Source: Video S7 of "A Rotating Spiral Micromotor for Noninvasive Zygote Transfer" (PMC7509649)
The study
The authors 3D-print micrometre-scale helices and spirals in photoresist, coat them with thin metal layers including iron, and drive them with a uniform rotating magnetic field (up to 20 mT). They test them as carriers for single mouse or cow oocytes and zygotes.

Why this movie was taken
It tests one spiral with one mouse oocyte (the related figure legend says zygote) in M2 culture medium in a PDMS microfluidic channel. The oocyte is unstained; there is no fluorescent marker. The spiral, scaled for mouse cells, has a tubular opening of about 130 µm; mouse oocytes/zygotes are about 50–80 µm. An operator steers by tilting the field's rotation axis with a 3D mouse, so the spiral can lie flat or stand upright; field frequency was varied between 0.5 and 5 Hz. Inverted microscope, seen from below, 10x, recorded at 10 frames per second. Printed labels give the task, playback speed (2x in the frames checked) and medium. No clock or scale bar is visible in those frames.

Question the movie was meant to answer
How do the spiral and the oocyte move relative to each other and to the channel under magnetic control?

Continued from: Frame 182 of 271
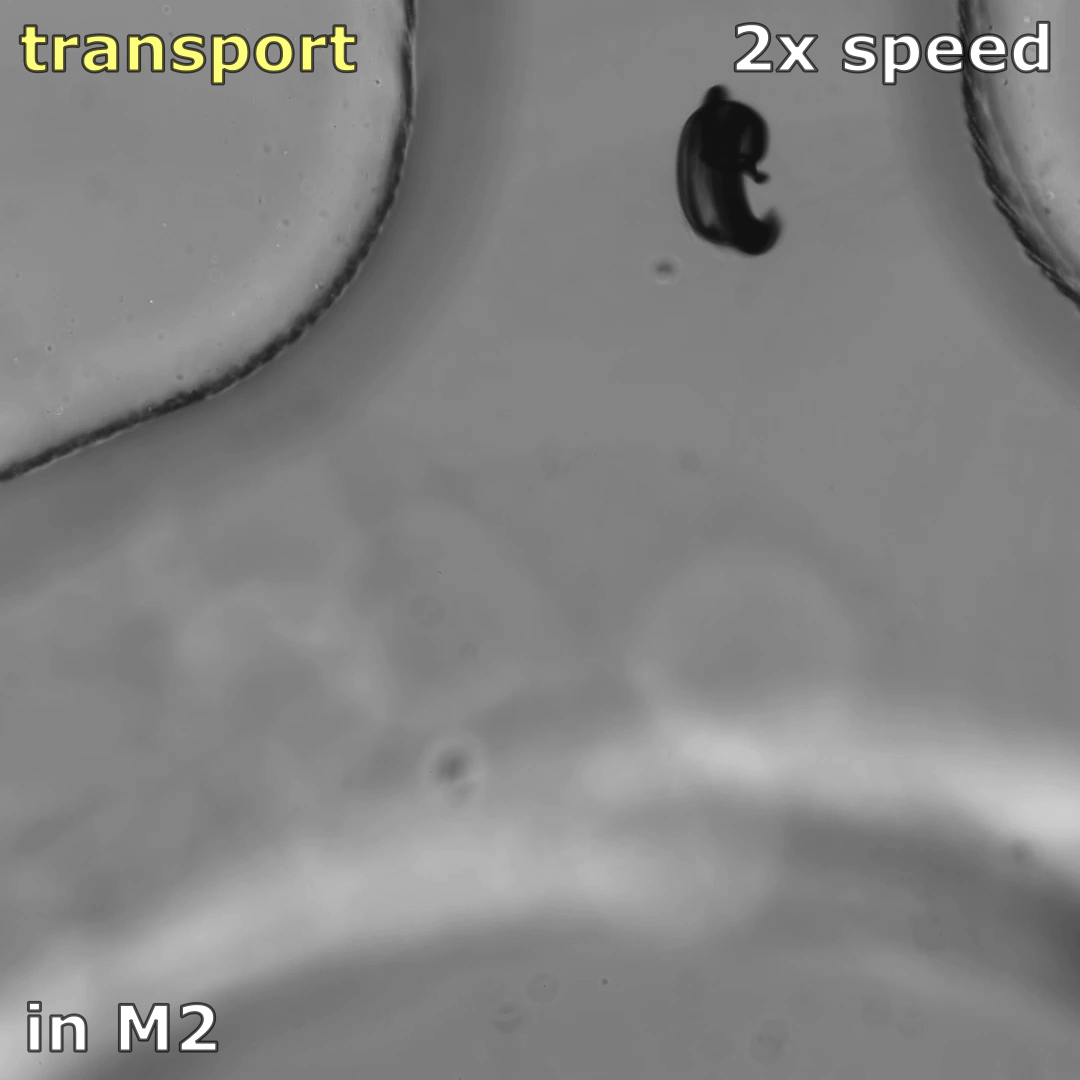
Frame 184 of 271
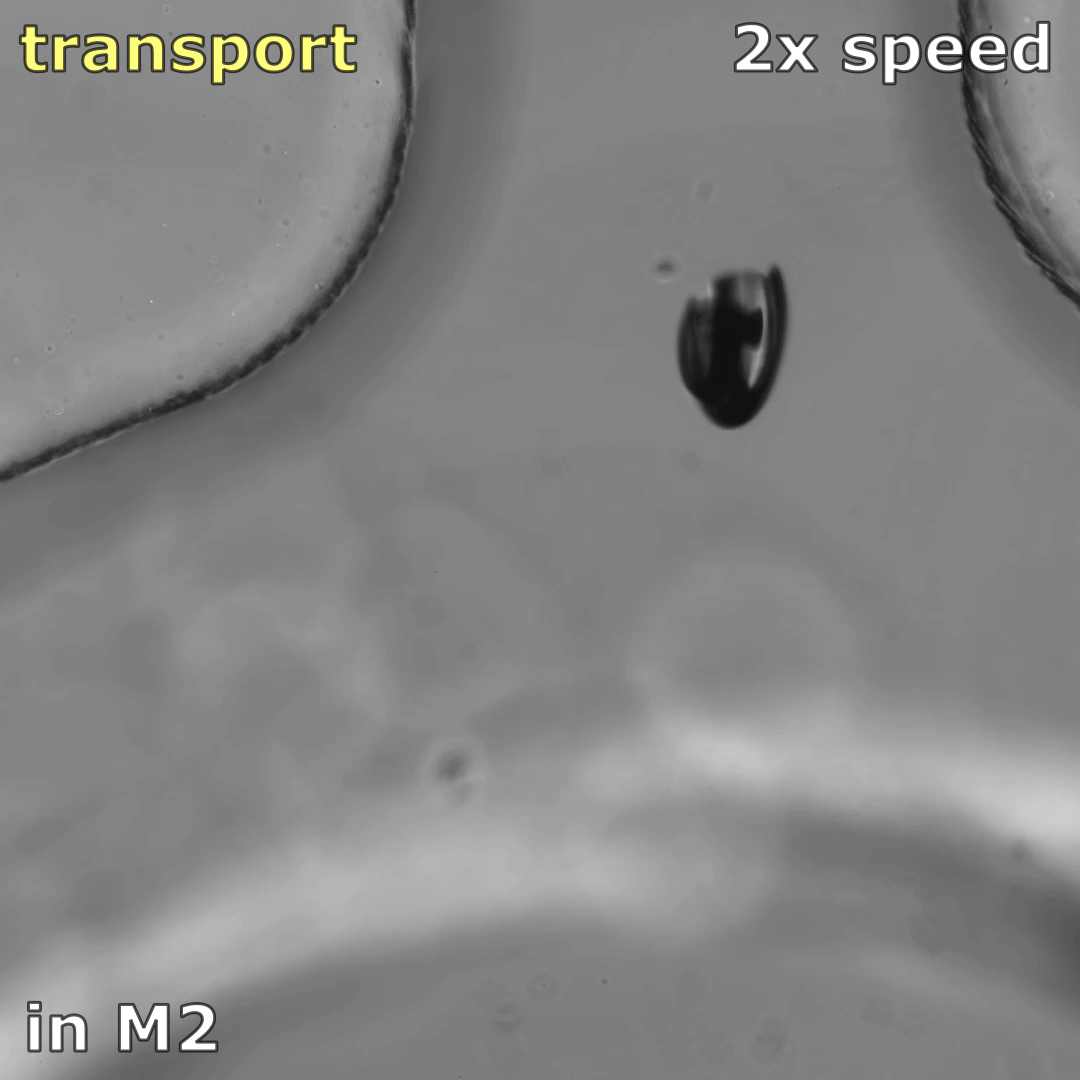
The spiral rolls on out of the straight channel into the chamber mouth, advancing roughly one coil width while the walls stay fixed in view. The two steps are similar, each about half a width, so rolling continues at much the pace it kept in the channel. The outline changes as the coil turns, which makes single step lengths approximate. The mouth, which faced sideways, now lies at the trailing end with the closed curve leading, so the coil is still turning as it travels.

The spiral passes within a fraction of its width of a speck that does not shift, so that speck is probably stuck to the floor. A fainter speck exposed behind the spiral moves slightly after it, as expected if the coil drags nearby medium along.

A pale, translucent patch shows between the arms at the trailing mouth, but neither granular cytoplasm nor a clear rim can be identified there. No released oocyte appears behind, so it is probably still caged, but its retention and condition remain unconfirmed.

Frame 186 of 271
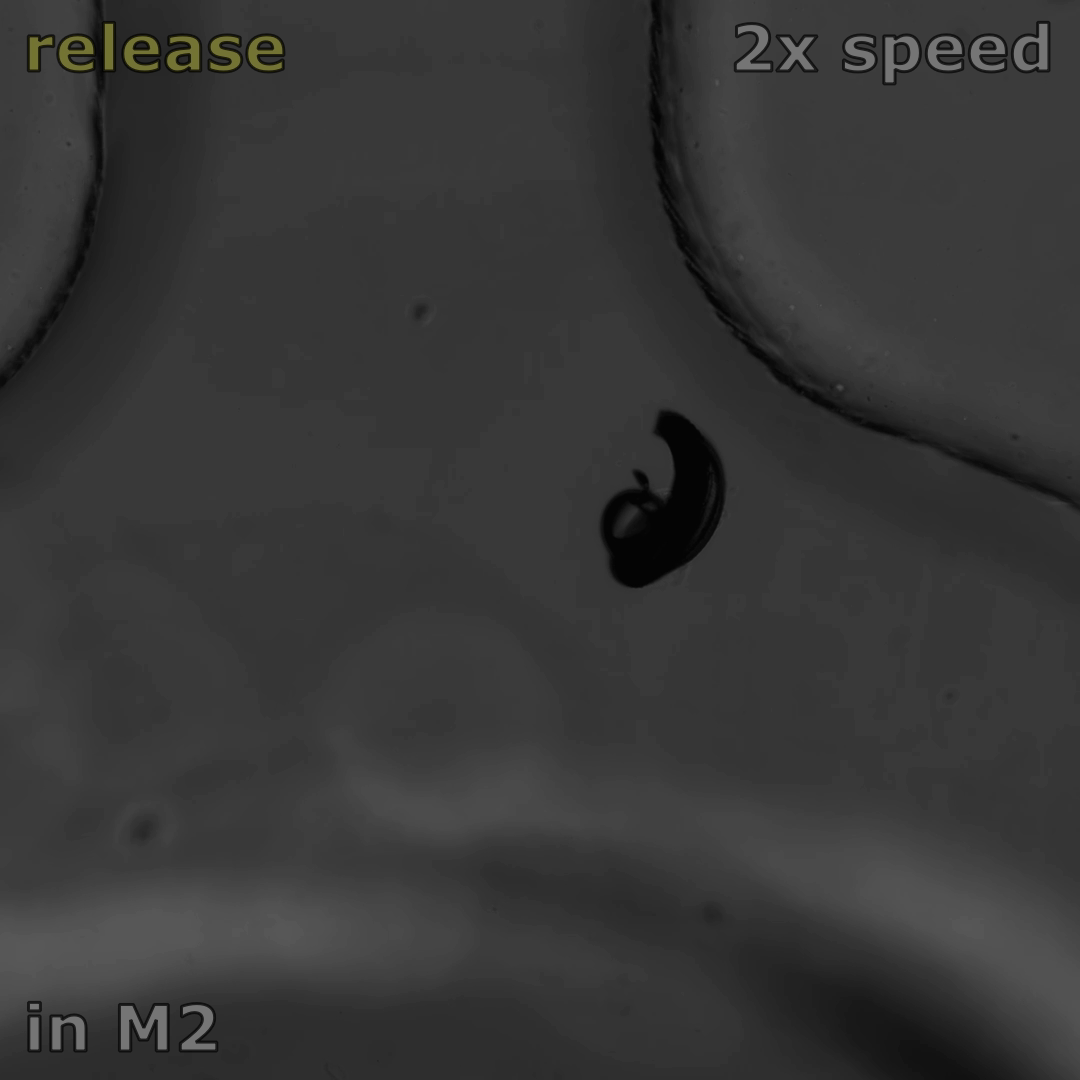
The record cuts to a new clip as the task changes from transport to release, but no release is visible yet. Measured against the channel walls and a fixed speck, the spiral lies about one and a half coil widths farther into the chamber, and nearer one rounded wall. That move went unrecorded, so its path and speed are unknown.

The coil is less foreshortened than during rolling: the outer arm shows as a broad crescent with its end exposed beside the open mouth. The operator has probably begun tilting it back toward the flat posture used for capture. Because the cell seemed loosely caged rather than stuck, turning the opening outward, perhaps with reversed spin, could let it slide out.

A rounded opening with a pale centre shows inside the coil, but its opaque rim suggests a tubular winding rather than zona. Neither granular cytoplasm nor a released cell is recognizable in this dim opening, so the oocyte's retention and condition remain unconfirmed.

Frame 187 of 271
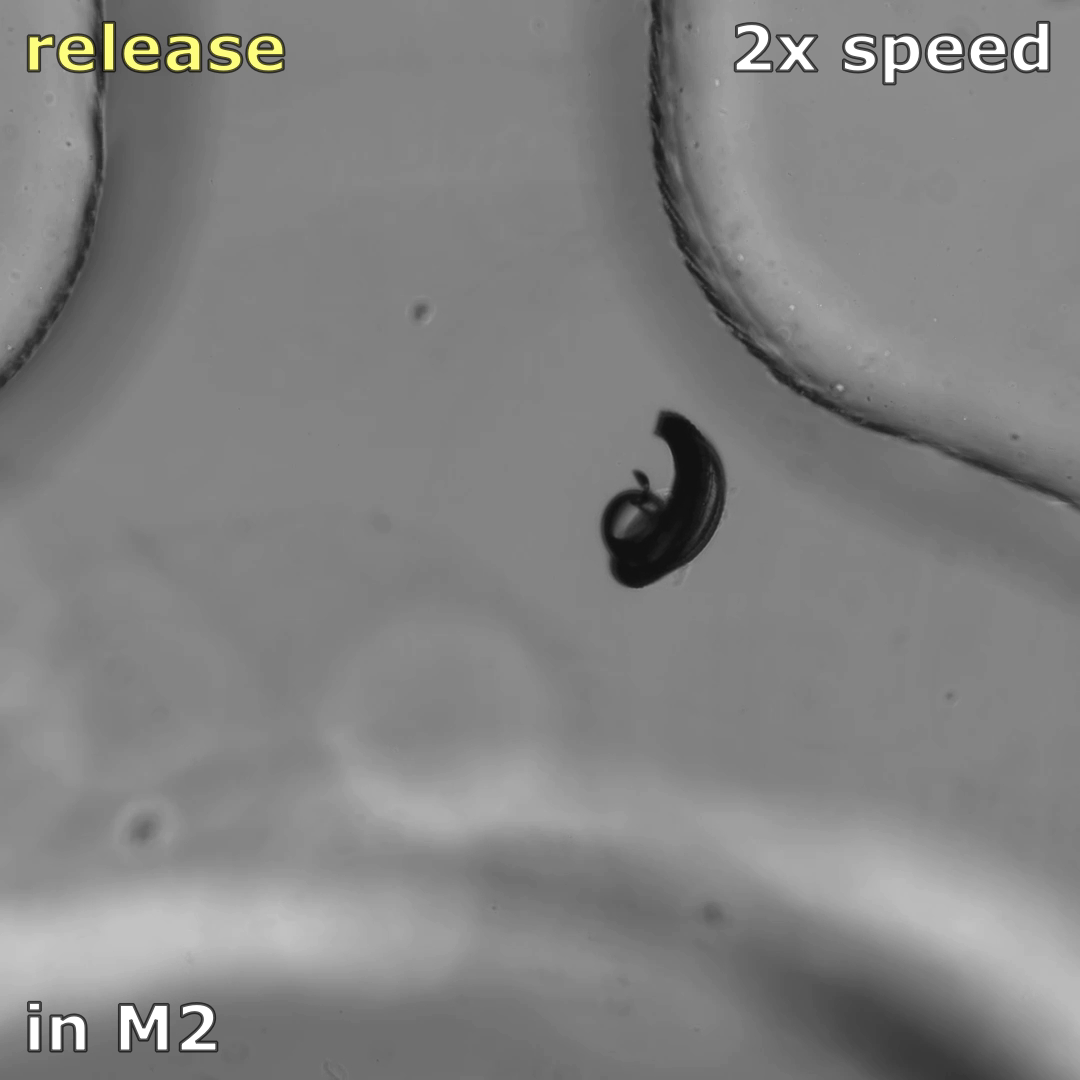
The spiral is at rest as the release clip opens, so the oocyte is not yet being pushed out. The coil keeps the same position, tilt and mouth direction against the chamber walls and fixed specks. The brightening is only the clip fading in. Earlier steps of this length showed about a quarter turn, so the field is probably not rotating now, unless the fade holds a still image. I see no tilting in progress, so the partly tipped posture was set before this clip.

The brighter view supports reading the rounded opening as a tubular winding: its wall is thick and opaque, unlike a zona, and light passes through its centre. A faint pale curve lies between this ring and the outer arm. It could be part of the oocyte's clear rim, but without granular cytoplasm beside it I can't identify it. No free cell is recognizable nearby, so the oocyte is probably still caged behind the windings, with its condition unconfirmed.

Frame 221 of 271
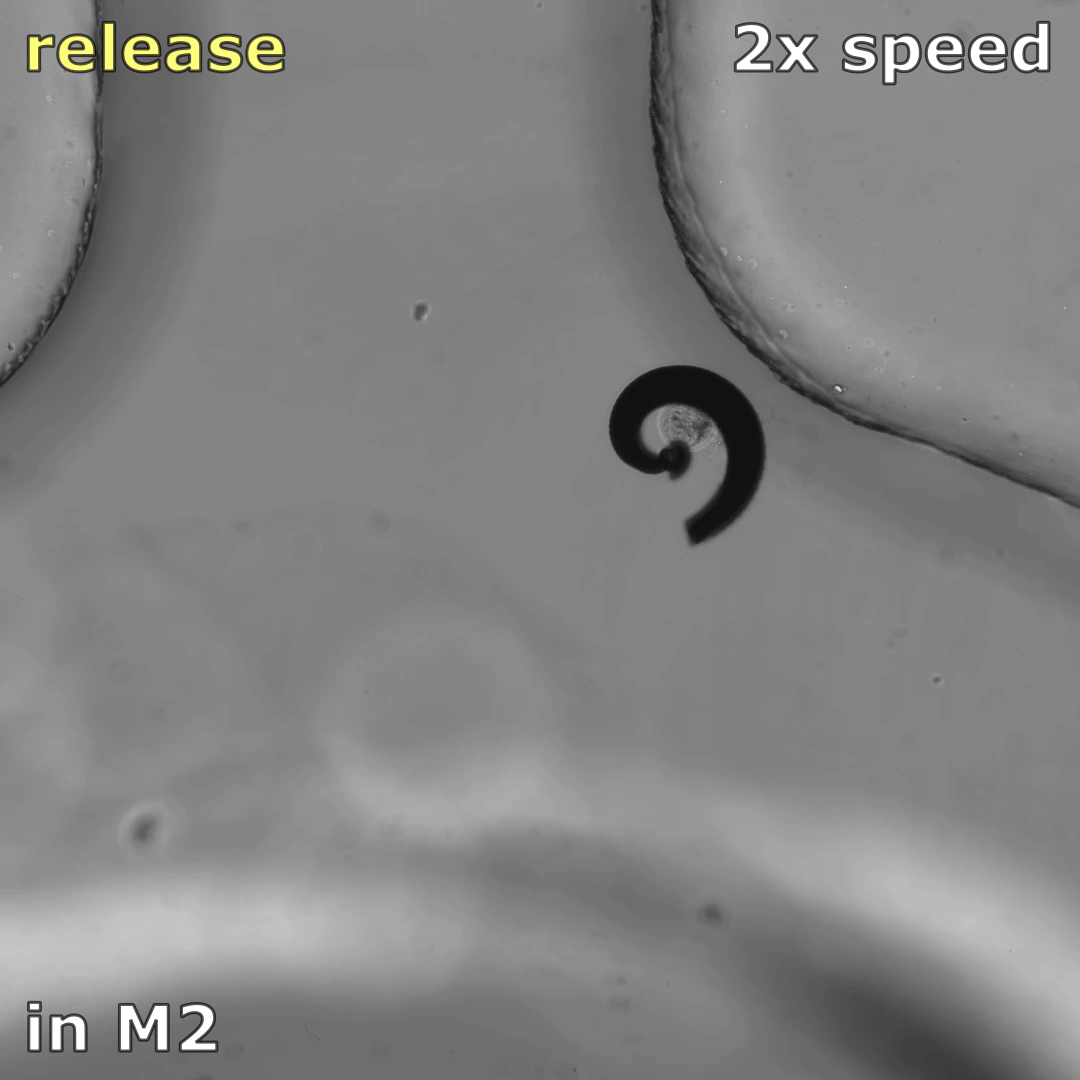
The oocyte is still in the spiral, which settles the doubt of the transport clips: the cell was probably caged behind the windings throughout. As the operator tips the coil flat early in this interval, granular cytoplasm with a clear rim reappears between the inner tip and outer arm, near the place it held before transport. The spiral now lies on its other face: seen from below, its arm winds outward in the mirror-image sense of the capture clip. Transport has therefore turned the coil over with the cell inside.

Spiral and cell then sit still, so opening the coil to view does not release the cell. Its sharpening during this rest comes with refocusing. At the very end the coil turns by about a third of a turn with little travel. Because the coil is flipped, this turn has the arm's open end leading, which is still the scooping sense. The cell follows nearly as far and shifts slightly deeper around the inner tip, as it did during capture. This first movement therefore retains the cell rather than expelling it.

The cell's visible outline is round without obvious squeezing, so rolling left no gross deformation, though viability remains untested.

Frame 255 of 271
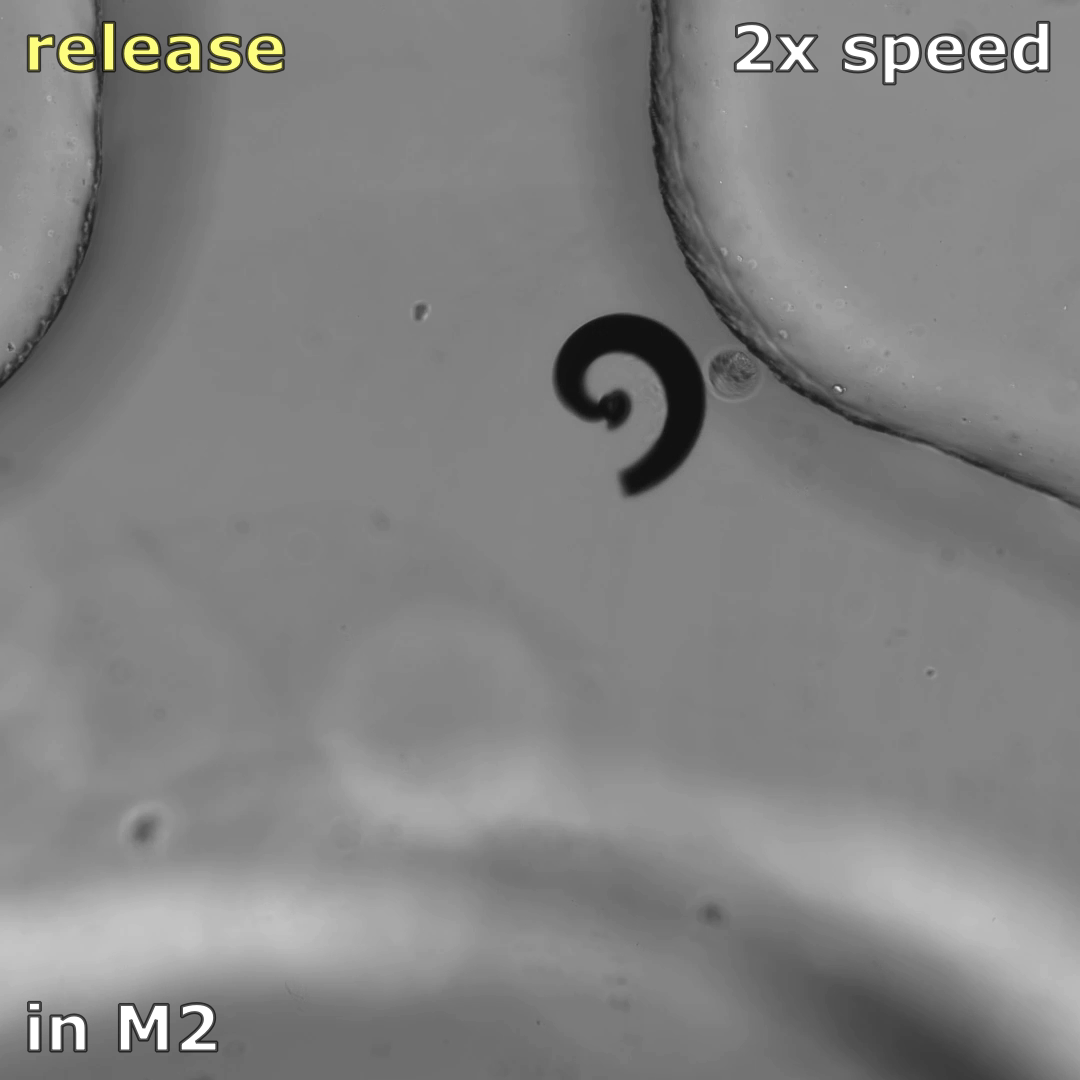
The spiral releases the oocyte by reversing its turn and spinning flat with its coil almost in place. It swings back, pauses briefly, and then turns steadily the other way with the arm's open end trailing. The early steps are small fractions of a turn, so this sense is clear. Because the coil was flipped during transport, this unscrewing spin has the same sense, seen from below, as the scooping spin of capture. What matters for the cell is the direction relative to the coil's winding.

For about the first two turns the cell moves only slightly outward. The steps then lengthen, probably because the spin speeds up, and within roughly three more turns the cell slides from beside the inner tip to the arm's end and out. It first protrudes while the mouth faces away from the chamber wall. It is then carried round the outside of the coil and now lies between the back of the arm and the wall. The cell lags behind the turning coil, so the cavity probably slides past it until the mouth arrives.

This easy exit further argues against firm sticking of the zona. Passive outflow seems unlikely, because the cell stayed caged at rest. The freed oocyte is round and granular with a clear rim, so the whole cycle caused no visible deformation, though developmental competence is untested.

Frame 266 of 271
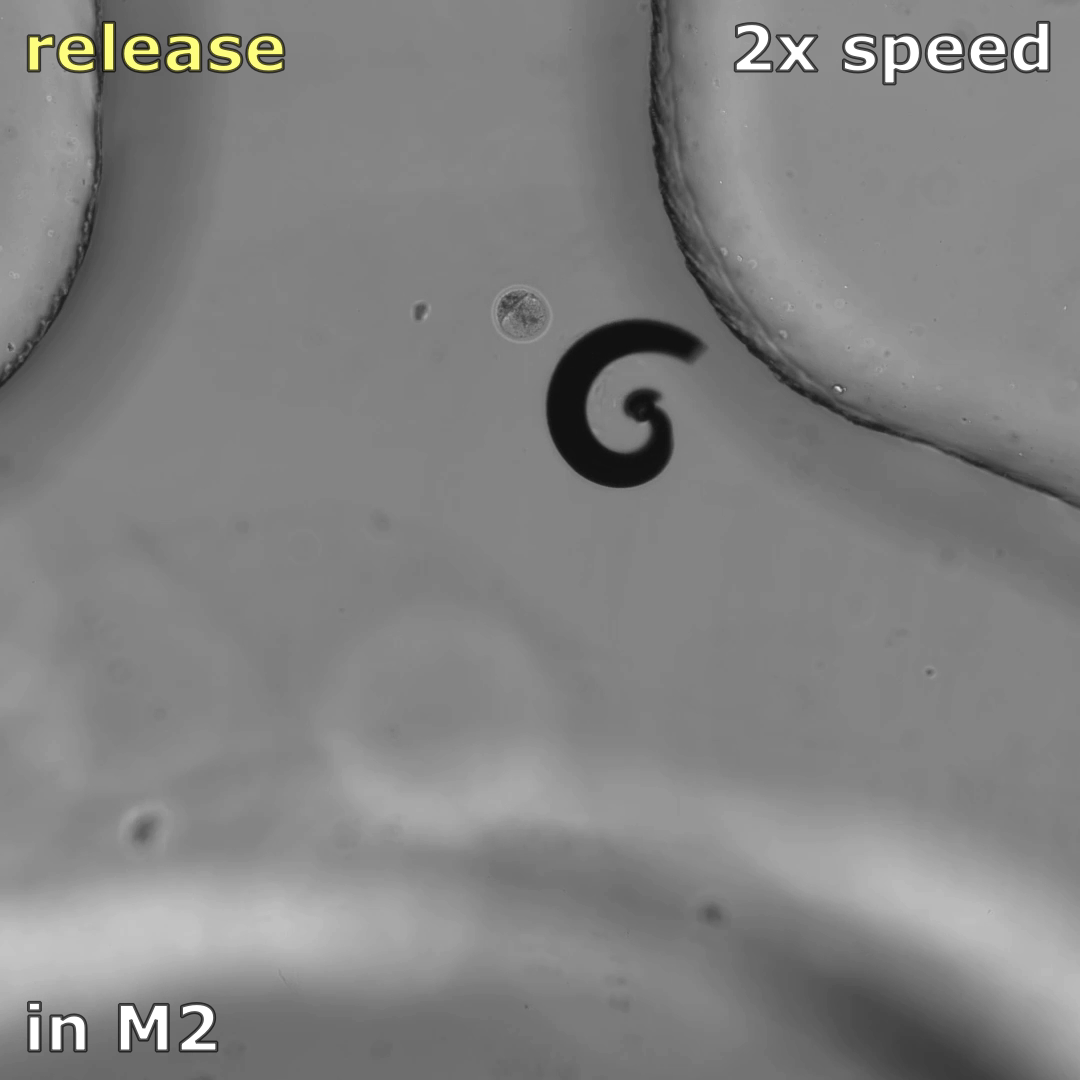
The freed oocyte is carried around the outside of the spinning spiral, away from the chamber wall, with a strip of medium now separating it from the coil. It sweeps roughly a third of a turn while the coil stays nearly in place. Viscous coupling probably moves it, perhaps after an initial push by the arm. The nearby speck does not move at all, so it is probably stuck to the floor and says nothing about flow.

The cell moves fastest beside the arm, then slows as the gap widens, as expected if swirl weakens with distance. The coil's poses are now too far apart to show its sense directly, but the cell orbits in the direction of the unscrewing spin seen during release, so that spin has probably continued. No recapture occurs, even when the mouth faces nearby: an arm whose open end trails cannot scoop the cell back.

The cell stays round with a sharp clear rim. Its cytoplasmic markings change, so it probably tumbles, though focus contributes; viability and fertilization remain undetermined.

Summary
A mouse oocyte cannot swim, so it moves only when pushed or carried by the medium. A rotating field turns the iron-coated spiral, which supplies both contact and viscous flow. No clock is visible and the frames seem unevenly spaced in time, so times are frame numbers.

- Capture (1 to about 130): The coil turns with its open end leading. It misses the cell once, scoops it in at about 15–18, and the cell slips inward by 35 and deeper by 102. Spiral and cell stop together at 110, as expected where viscosity dominates.
- Transport (131–185): The tipped-up coil goes back to the corner where it caught the cell, then down a side channel into a chamber, about 30 coil widths in all. The windings hide the oocyte.
- Release (186–271): The coil lies down on its other face (192–196) and the oocyte reappears. After a short scooping turn (219–221) the coil reverses, with its open end trailing. The cell slides out at about 253 and is swept around the coil until 266.

It is round with a clear rim, probably the zona pellucida, before and after. That shows no gross deformation but doesn't establish viability. Cuts leave two moves unrecorded.

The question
The movie answers this largely. The direction of spin relative to the coil's winding decides where the cell goes: open end leading draws it in (15–102), open end trailing lets it out (224–253). The coil was turned over in between, so both spins have the same sense seen from below. The cell is held as in a loose cage, following the rotation yet slipping. Flat, the spiral gains only about an eighth to half a coil width per turn along the wall. Tipped up, it covers about 0.6 width per displayed frame, several times the capture average, and steers clear of the walls, probably rolling on the floor with slip. The authors' comparison at a fixed 4 Hz shows the same contrast without a cell. The oocyte's path inside the tipped coil is hidden; its reappearance shows only retention. Field direction and frequency aren't shown, and fast spins (84–109, 244–266) are too sparsely sampled to read direction from the coil alone.

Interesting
1. The oocyte slides both ways without visible sticking (15–102, 224–253), while a small particle enters, circulates past it and leaves (60–87). The zona may be separated from the coating by a thin lubricating film, with recirculating medium inside the cavity. I am moderately sure adhesion is weak. Test by tracking intact and zona-free oocytes with flow tracers at high frame rate, in protein-free and protein-containing medium.

2. The freed oocyte orbits, and its markings change, suggesting tumbling (255–266). Swirl could therefore shear it even without contact. Orbiting is clear; tumbling is probable, as focus contributes. In other work, vibrating culture of mouse oocytes improved development in some conditions, but wall shear estimated above 2 dyne/cm² reduced it (PMC12281121). Track zona-bound beads, estimate the shear here, then compare blastocyst rates with still controls.

3. The cytoplasm is patchy, with a pale line across it (1, 110–118, 266), and no clear pronuclei or polar body. This could be orientation, a surface fold, fragmentation or ageing. I am unsure, but its presence at frame 1 suggests it was not all caused by handling. Test with focal stacks, DNA and membrane stains, and culture afterward.

